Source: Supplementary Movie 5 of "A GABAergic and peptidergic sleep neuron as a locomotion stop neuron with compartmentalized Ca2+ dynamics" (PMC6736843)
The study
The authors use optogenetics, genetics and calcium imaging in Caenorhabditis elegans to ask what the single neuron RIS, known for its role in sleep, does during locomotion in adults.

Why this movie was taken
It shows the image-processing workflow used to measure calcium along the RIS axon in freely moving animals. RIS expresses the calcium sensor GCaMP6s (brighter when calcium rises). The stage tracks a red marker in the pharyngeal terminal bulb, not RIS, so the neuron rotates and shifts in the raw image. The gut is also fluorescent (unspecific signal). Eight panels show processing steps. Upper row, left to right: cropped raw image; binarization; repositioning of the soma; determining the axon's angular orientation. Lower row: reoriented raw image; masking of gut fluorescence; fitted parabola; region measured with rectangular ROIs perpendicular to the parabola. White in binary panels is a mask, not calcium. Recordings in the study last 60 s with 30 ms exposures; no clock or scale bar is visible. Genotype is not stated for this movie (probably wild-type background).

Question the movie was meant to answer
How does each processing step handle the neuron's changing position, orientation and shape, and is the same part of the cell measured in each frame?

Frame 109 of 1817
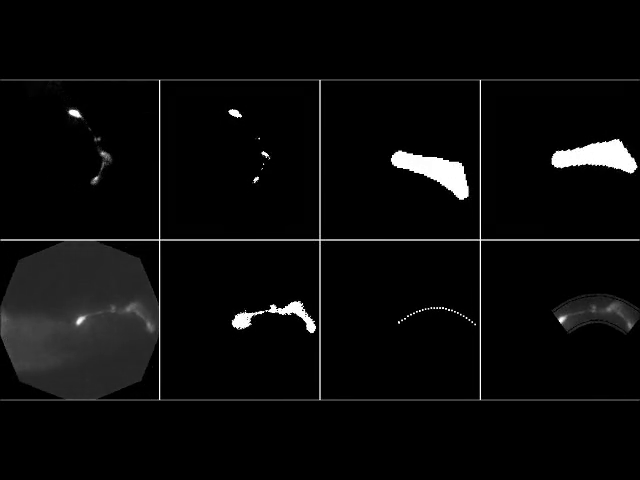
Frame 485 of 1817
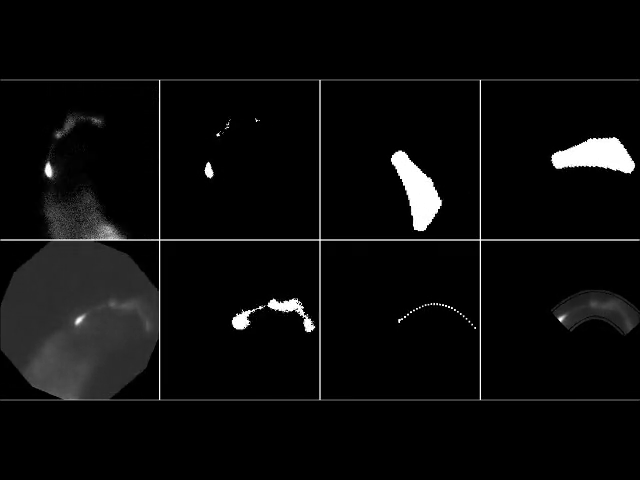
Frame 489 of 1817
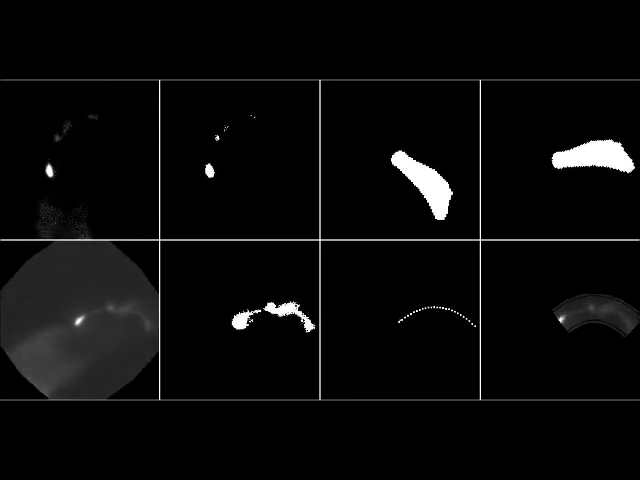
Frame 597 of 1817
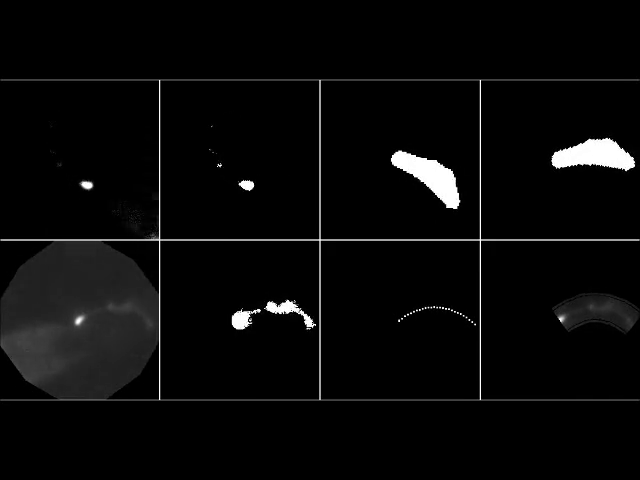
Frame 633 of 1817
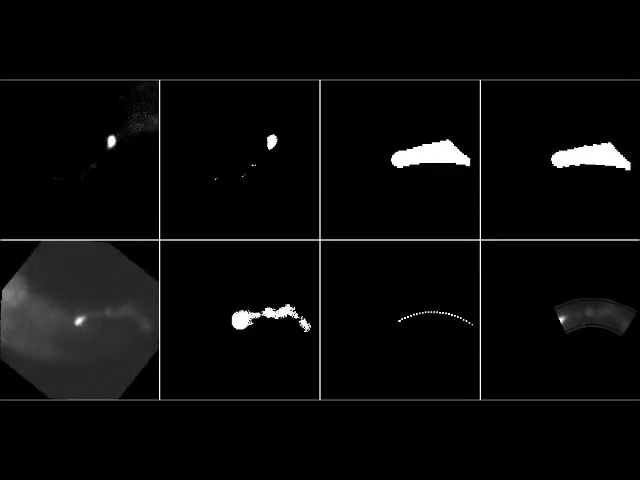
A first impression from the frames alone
Distal RIS transients start mostly at one phase of the head bend, at or just after the extreme toward the soma's side. In the kymograph, the neck reaches its extreme toward the soma's side near frames 95, 370 and 915, and holds long plateaus on that side near 1285-1355 and 1650-1740. The distal brightenings near 100, 395, 927, 1325 and 1675 all begin at or shortly after these phases. The weak event near 655 comes later, during the return bend. About ten other soma-side extremes (for example 203, 278, 520, 734, 826, 1035, 1144) have no clear brightening, so posture alone does not produce the signal. Cycles containing the large events are mostly longer than the others. Inference: RIS activation, or the decision to pause, may be allowed only in a window of the bend cycle, so the animal stops in a particular neck posture. Since stopping itself freezes the phase, onset times rather than plateau occupancy must be tested.

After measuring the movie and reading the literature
Stop-neuron signals cluster near one head posture
In one recorded worm, five of six calcium bursts in a neuron that helps it stop began near the neck's furthest bend toward its belly side, but this was not clear of chance once the worm's slowing was allowed for, and neither of two bursts in another movie began there.

RIS is a single interneuron whose activity accompanies slowing, stopping and reversal in adult worms. The first reader proposed that its nerve-ring transients start when the neck is bent toward the RIS cell body, and that stopping may be allowed only then.

What is against it comes first. When onsets are compared with frames of similar speed and recent slowing, the preference is not significant (angle p 0.08-0.43; phase p 0.10-0.38). In the only independent movie, 0 of 2 onsets fall at that extreme. A calcium-insensitive dye and phase-timed stimulation cannot be tested in these files.

The timing itself is in the pixels. I measured neck bend from the orientation mask, checked it against the gut direction, and measured distal axon signal relative to background to cancel display scaling. Six sharp transients start at frames 101, 393, 653, 925, 1321 and 1665. Five of six start at 5-9 degrees in a cycle running to about 50; the weak one at 653 starts at 33 degrees. The soma side is labelled ventral in Supplementary Fig. 4. Ten other ventral extremes have no transient, so posture alone does not create the signal.

Unmatched statistics are marginal. Phase concentration is 0.64, with Rayleigh p = 0.08 and time-shift p of 0.013-0.057 depending on the phase definition; angle cutoffs give p from 0.004 to 1.0. Allowing for sensor delay weakens the angle test to 0.07.

Movies 6 and 7 are the same recording, and Movie 7 supplies velocity. Speed had already fallen over the 24 frames before 101, 393, 925 and 1665. The animal was recovering from a reversal before 1321. At 653 speed had not fallen, and that is the one event off the preferred angle. Some evidence still favours a bias: 3 of the 4 onsets in ordinary forward movement are below 10 degrees (p = 0.024), and the matched test has little power.

The paper plots these transients with velocity in Fig. 5c and aligns events to peaks, reversals, speed and acceleration. I found no bend-phase analysis in what I examined. Phase restriction of a motor event is already known: Kaplan and colleagues showed that head-casts begin at restricted undulation phases and in long cycles. Only a link to RIS would be new.

Seen: clustering of 5 of 6 onsets in one animal. Inferred: it most likely reflects few events plus slowing that accompanies certain bends. Untested: any cause. I give a true bias about one chance in seven.

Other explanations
1) A real bias of RIS activation or stop decisions toward the ventral (soma-side) extreme (about 15%). For: 5 of 6 onsets, R = 0.64, 3 of 4 forward onsets. Against: velocity-matched p 0.08-0.43, Movie 8 0 of 2, one animal. A strict 'only in a window' rule is contradicted by event 653 and by Movie 8 clip A. 2) Stopping freezes phase, so low-angle time is over-counted (about 9% as sole cause). For: long low-angle plateaus at about 1285-1355 and 1665-1740. Against: the share of frames below 10 deg is 29% with or without the 100 frames after each onset, and the shift null keeps dwell times. 3) Posture, focus or ROI artefact makes the brightening (about 3%). Against: ten other soma-side extremes show no such rise under the same measurement, and the rise is fast with slow decay and strongest in the distal axon. For: a weak ripple with posture is visible in the branch part of the kymograph, and no calcium-insensitive channel in RIS exists here.

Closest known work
Nearest: PMC7014571 Kaplan et al. 2020 (opened, passages): 'phase-nesting', where head-casts start only at restricted phases of the propagated-bend cycle, mostly in the longest cycles. Same: a motor event limited to a window of the undulation and tied to long cycles. Differs: the events are SMD-driven head-casts, and RIS was silenced with hisCl in its imaging. What is left as new: only a possible link of RIS onset to bend phase, unproven here. PMC6736843 (source, opened): same recording; RIS against slowing and reversal, no bend phase found. PMC8560089 Ji et al. 2021 (opened, passages): phase-dependent response of the head oscillator to muscle inhibition; no RIS result in the passages returned. PMC10617738 (not opened, abstract): turning suppresses mechanosensory-evoked reversals. PMC6325537 (not opened, abstract): RIA encodes head orientation and sensory input. PMC7053779 (not opened, abstract): locomotion interneurons including RIM activate RIS in sleep. Six searches found no paper on RIS onset against bend phase.

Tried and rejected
Movies 6 and 7 as replicates: rejected, same recording. Two automated bend measurements of Movie 8: rejected because overlays showed the soma or axon wrongly picked; a check is used only around the onsets, with outliers (for example 871-887, gut mis-picks) ignored. Raw panel brightness: rejected because of per-frame scaling. Best-frame time map for Movie 7: no consistent line, replaced by a constrained linear fit. Velocity-matched null: came out against the phase claim; low power, event 393 unmatched. My first report said 101 began in undisturbed forward movement; speed was already falling, and this is corrected.

